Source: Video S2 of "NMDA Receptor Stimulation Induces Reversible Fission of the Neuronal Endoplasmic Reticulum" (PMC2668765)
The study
The authors examine the structure of the endoplasmic reticulum (ER) in living mouse hippocampal neurons, in primary culture and in organotypic slices, with and without drugs acting on glutamate receptors. They use fluorescence recovery after photobleaching (FRAP) to measure how ER proteins move.

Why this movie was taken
It is the untreated example of a FRAP recording in a slice. The cultured hippocampal slice comes from a Thy1-RedER transgenic mouse (line 18), in which many CA1 pyramidal cells express RedER, a DsRed2 protein targeted to and retained in the ER lumen (red, the only channel). No drug was added. Confocal time-lapse, single panel; the white rectangle labelled "FRAP ROI" marks the dendritic region bleached with the laser after the 5th frame (t = 24 s). The printed clock runs from 0.0 to 146.8 s over 25 frames, about 6 s apart (the caption gives 0.2 Hz). Scale bar 10 µm.

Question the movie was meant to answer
After bleaching, what happens to the RedER signal inside the marked region over time, and what happens in the rest of the cell and its neighbours?

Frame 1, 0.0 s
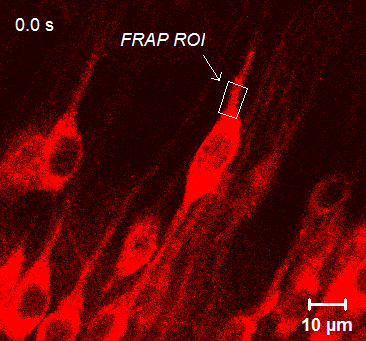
These CA1 pyramidal neurons carry RedER, a DsRed2 protein retained inside the ER lumen, so each cell's signal maps its calcium-storing, protein-folding membrane network. In neurons generally, the ER forms a single compartment running from the nuclear envelope through the soma into the dendrites, and soluble luminal proteins diffuse along it.

At rest, before any bleaching, RedER fills the cytoplasm of the central neuron's spindle-shaped soma and surrounds a dimmer nucleus, as expected for a protein kept out of the nucleoplasm. The signal runs without a visible gap into the dendrite through the marked region, which covers roughly 9 µm just beyond the soma. That process is probably the apical dendrite, since many neighbours send processes the same way. At this resolution an even signal fits a continuous ER but cannot prove it, because closely packed separate vesicles could look similar.

The bleach will test this. If the lumen is connected, unbleached RedER should enter from the soma and the more distal dendrite; if it is fragmented, the segment should stay dark. The large somatic ER is a ready reservoir, though its signal looks saturated, so small losses there could go unseen. Neighbouring cells, with separate ER, serve as controls for general fading.

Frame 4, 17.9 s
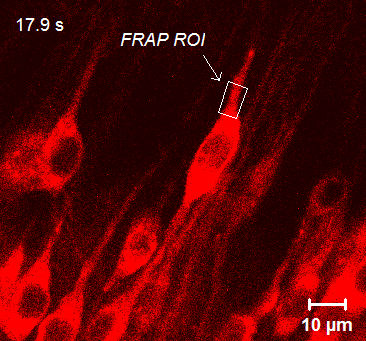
The ER of the central neuron holds steady through the four baseline frames up to 17.9 s. RedER still fills the soma around the dimmer nucleus and continues through the marked dendrite without a lasting gap or beading, and the neighbouring pyramidal cells keep their shape and brightness. The small differences in the marked dendrite and the thin, faint processes are no larger than frame-to-frame noise or slight focus changes.

This steadiness does not mean the protein is still. RedER molecules are probably diffusing back and forth through the lumen all the time, but with the label in balance along the dendrite, equal exchange in both directions leaves no visible trace. The bleach is needed to mark one group of molecules and reveal that movement. The baseline also shows that scanning alone causes no obvious fading or ER break-up over 18 s, so a sudden loss confined to the marked segment could be credited to the laser pulse.

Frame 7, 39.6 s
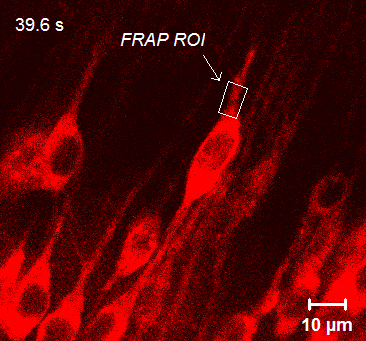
The laser has destroyed the fluorescence of about half the RedER signal in the marked dendrite, and unbleached protein is already replacing it. The segment matched baseline at 23.8 s, stood at about 48% of it at 33.6 s, and by 39.6 s is back to about 64%. The third nearest the soma rises from about 41 to 67% of its own baseline and the middle from 40 to 56%, while the distal third stays near 70%.

The dimming reports bleached molecules, not lost ER. Refilling from the soma end within 6 s suggests that the lumen is open, with RedER diffusing in mainly from the large somatic pool. Some exchange probably happened before the first post-bleach image, which would help explain the residual signal. New synthesis and maturation of DsRed2 would be far too slow. Spontaneous recovery of the fluorophore should not favour the soma end over an equally dimmed middle.

The loss also reaches a little past the marked region. The soma's base dips by about 10% at 33.6 s and is already returning, as expected if the soma replenishes it, although saturation hides the true size of the dip. The dendrite just beyond the segment falls to about 85% by 39.6 s, while thin neighbouring dendrites lose only about 4%, so bleached RedER is probably spreading outward there. Neighbouring somata show no matching drop.

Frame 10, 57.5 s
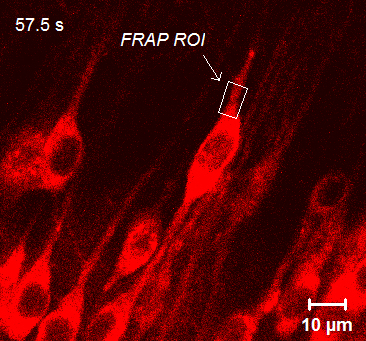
Unbleached RedER keeps refilling the bleached dendrite, now more gradually than in the first seconds. Between 39.6 and 57.5 s the segment brightens from about 64 to 78% of baseline, roughly the gain it had made in the previous 6 s, and its signal again forms a continuous band joining the soma to the distal dendrite. The third nearest the soma reaches nearly 90% of its own baseline while the middle and distal thirds reach only 70 to 75%. The dendrite's taper cannot explain this lag because each part is compared with itself, so the net supply comes mainly from the somatic ER, though partial saturation makes the soma end look somewhat more complete than it is.

The slowing is what diffusion predicts: as fluorescent molecules enter and bleached ones leave, the concentration difference driving net exchange shrinks. DsRed2 forms tetramers, and narrow, winding ER tubules probably slow it further, so refilling several micrometres over tens of seconds is plausible. Continued recovery strengthens the case for a connected lumen, since sealed vesicles would have kept the segment dark.

The dendrite just beyond the segment remains at about 80 to 85% of baseline, a larger loss than the roughly 5% in most thin neighbouring dendrites. It has probably given up fluorescent RedER and taken in bleached molecules, with too little ER to buffer the exchange as the soma does.

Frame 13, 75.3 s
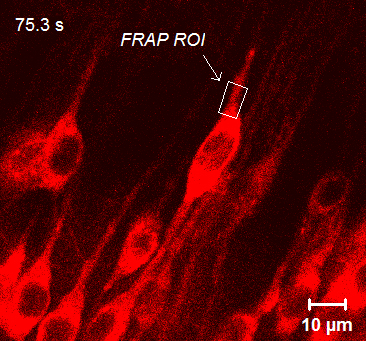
The bleached dendrite is approaching a new balance, with RedER still entering slightly faster than it leaves. Between 57.5 and 75.3 s the segment gains a further few percent, from about 78 to 84% of baseline, which exceeds the 1% scatter between baseline frames. The soma end has nearly regained its earlier signal, while the middle and distal parts remain near three quarters of theirs, and the link to the distal dendrite is unbroken.

A slowing like this is expected as mixing removes the concentration difference. Bleached molecules do not vanish; they probably spread into the soma and distal dendrite, where the large somatic pool dilutes them. The remaining deficit could reflect slow exchange through narrow tubules or a small trapped fraction, and these images alone cannot separate the two.

The ER shows no beading or new gaps, so the bleach itself has not visibly fragmented it. The neighbours are not perfectly constant: their bright somata hold, but some thin dendrites have lost roughly 5 to 15% since the baseline, and nuclear outlines are sharpening. A slow focus change, perhaps with some imaging bleach, is therefore lowering signal in thin processes, and part of the segment's remaining deficit may come from this.

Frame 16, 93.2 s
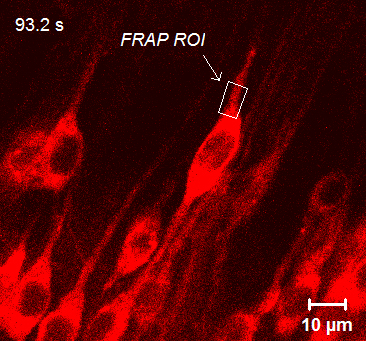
The ER of the bleached dendrite stays near its new balance: from 75.3 to 93.2 s, RedER in the segment holds at about 84% of baseline and changes no more than the flicker between frames. The signal keeps its brighter soma end and still joins the distal dendrite without a new gap.

This holding phase tells us less about connectivity than the earlier refilling did. Once fluorescent and bleached molecules are nearly evenly mixed, exchange in both directions leaves no trace, and a lumen that closed now could look just as steady. The case for an open lumen therefore rests on the recovery, while the plateau shows that the gain was not a brief fluctuation. RedER is probably still diffusing through the segment.

Thin processes elsewhere keep losing a little signal. The most distal visible part of the central dendrite falls by several percent, and thin neighbouring dendrites dim too, whereas the brighter somata hold. A loss shared by separate cells points to slow focus change or imaging bleach, not to ER remodelling, although spread of bleached RedER may add to it in the central dendrite. The same process could hide a slow further gain in the segment. No cell shows beading or fragmentation of its ER.

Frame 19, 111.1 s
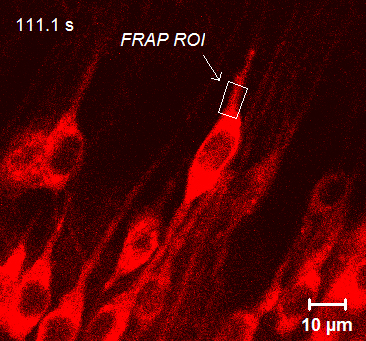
The ER of the central neuron did not visibly change its layout from 93.2 to 111.1 s. RedER in the bleached dendrite stays at its recovered level, about 85% of baseline, brightest next to the soma and continuous with the distal dendrite, with only noise-sized ups and downs. Nearly 90 s after the bleach, the segment has neither lost the returned signal nor broken into beads, so the recovery is lasting.

The missing 15% need not be immobile protein. Thin dendrites of neighbouring neurons that were never bleached by the laser have lost about 10 to 20% of their starting signal by now, so the segment stands about where an untouched dendrite would. Most of the luminal RedER is therefore probably mobile. The same comparison means that the flat level may combine a slow continued refilling with a slow general loss.

That loss is probably mostly a focus effect. Several neighbouring somata have begun to shift slightly, and the central nucleus is growing clearer, while dim but thicker cells lose only a few percent. Neighbouring somatic ER and thin dendrites keep their form, with no sign of fragmentation.

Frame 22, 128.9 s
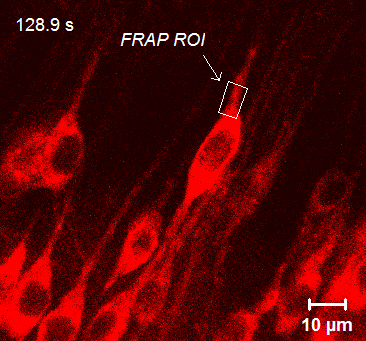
The ER of the bleached dendrite shows no visible change from 111.1 to 128.9 s. About 105 s after the bleach, RedER in the segment keeps its recovered level, still brightest beside the soma and joined to the distal dendrite, and it varies no more than between neighbouring frames.

The steady overall pattern probably hides constant small-scale activity. In other living cells, ER tubules form, lengthen and change shape within seconds [PMC2248189], but here they are packed too tightly in the dendrite to be resolved. What the movie does show is that the neuron keeps its large-scale ER layout without drugs and after a laser pulse, with no beading or swelling, so neither the bleach nor the repeated scanning seems to have caused gross damage. In such an ER, the soma and dendrite can probably share soluble luminal proteins.

Some neighbouring somata shift by a few tenths of a micrometre and show a slightly different slice of their cytoplasm and nucleus, while the central soma barely moves. The tissue is therefore drifting unevenly through the imaging plane, which probably explains most of the continued slow dimming of thin dendrites around the bleached cell. Their ER keeps its continuous form.

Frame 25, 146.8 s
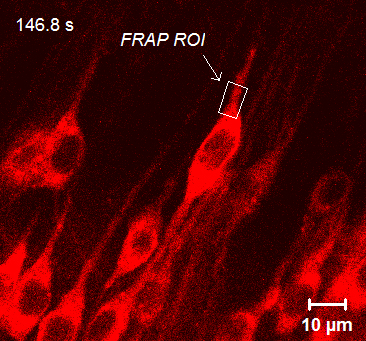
The ER of the central neuron ends the recording at the balance it reached about a minute earlier. From 128.9 to 146.8 s, RedER in the bleached dendrite shows no lasting rise or fall, at about 84% of baseline. It remains brightest beside the soma and still runs on into the distal dendrite, about two minutes after the bleach.

Taken together, the local loss, quick partial return, slowing and long plateau fit a mostly mobile luminal protein mixing through a connected ER. The signal returned first at the soma end and last toward the distal end, so the soma was probably the main net source. Unbleached neighbouring dendrites have also lost roughly 10 to 25% of their signal, so the remaining deficit does not by itself reveal an immobile fraction.

The rest of the neuron responded unequally. The soma's base dipped briefly and returned, buffered by its larger pool, though saturation hides small changes. The dendrite just beyond the segment fell soon after the bleach and never regained its baseline, at first from exchange with the bleached segment and later probably also from the general loss. Neighbouring neurons keep their ER layout, with slow dimming of thin processes and some drift of their somata, so this undrugged ER shows no sign of fragmentation.

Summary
CA1 pyramidal neurons carry RedER inside the ER lumen, where a soluble protein can spread as far as the lumen is connected. From 0.0 to 23.8 s the central neuron's ER filled its soma and ran steadily into the dendrite. The laser then destroyed fluorescence in a segment roughly 9 µm long beside the soma, leaving it at about 48% of baseline at 33.6 s. Unbleached RedER entered quickly, bringing the segment to 64% by 39.6 s and 78% by 57.5 s. It reached about 84% at 75.3 s and held there to 146.8 s. The displayed signal recovers with a half-time of about 10 s.

This course fits diffusion: net exchange is fast while the concentration difference is large, then fades as bleached and fluorescent molecules mix. The refilling began at the soma end, so the large somatic ER is probably the main reservoir. The dendrite just beyond the segment dimmed instead, probably by exchanging RedER with it. The ER kept its overall layout, without visible beading or new gaps. Thin dendrites throughout the field slowly lost signal and several neighbouring somata shifted by up to about half a micrometre, so tissue or focus drift limits how exactly the late levels can be read.

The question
RedER in the marked dendrite falls by about half after the bleach (33.6 s), returns partly by 39.6 s, and levels off from about 75.3 s at roughly 84% of its 0.0 s level. Unbleached neighbouring dendrites end at roughly 75 to 90% of theirs, so compared with them the recovery is nearly complete. In the rest of the cell, the soma's base dips by about 10% and returns, while the dendrite just beyond the segment falls to about 85% by 39.6 s and does not recover. Neighbours show no bleach-linked drop, only a gradual dimming of thin processes.

The movie answers clearly that recovery occurs, that the sudden loss was confined to the bleached region and its immediate surroundings, and that refilling starts from the soma end. It answers only partly how complete recovery is. Somatic saturation, which also inflates the recovery seen at the soma end, and uneven dimming of the controls prevent an exact mobile fraction. Lasting recovery supports a connected lumen with mostly mobile RedER.

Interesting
1. The segment refills from the soma outward: by 39.6 s the third nearest the soma has risen from 41 to 67% of its own baseline and the middle from 40 to 56%, while the distal third has not risen. The soma probably supplies most of the net RedER. Confidence is moderate to high, since each part is compared with itself and taper cannot explain it, although the soma end is partly saturated. Bleaching the same length farther out, with unsaturated imaging, would test whether the asymmetry follows the soma.

2. The dendrite just beyond the segment falls within the first 6 to 12 s after the first post-bleach image, when neighbouring dendrites have barely changed. It probably gave up fluorescent RedER and took in bleached molecules, and had too small a pool to hide it. Confidence is moderate for this early fall and low for the later dimming farther out, which neighbours share. Repeated bleaching of the segment while tracking the distal ER, with z-stacks and neighbours as controls, would separate these.

3. The late dimming of thin dendrites is probably mostly focus drift. In the paper's companion slice recording after glutamate, an unbleached dendrite lost only about 5% over 188 s. Confidence is moderate, because laser settings may differ. In that recording the same reporter rose only from about 33 to 47% of baseline in its bleached segment, which also suggests that spontaneous fluorophore recovery adds little here, though its bleach may have lasted longer. A z-stack at each time point would settle the focus question.

4. One neighbour shows only a thin RedER rim around a dark interior, while the central soma is densely filled. This could reflect less perinuclear ER, lower expression, or a different optical plane. The contrast is clear, but its cause is uncertain. Z-stacks with an independent ER marker and a neuronal identity marker would test it.

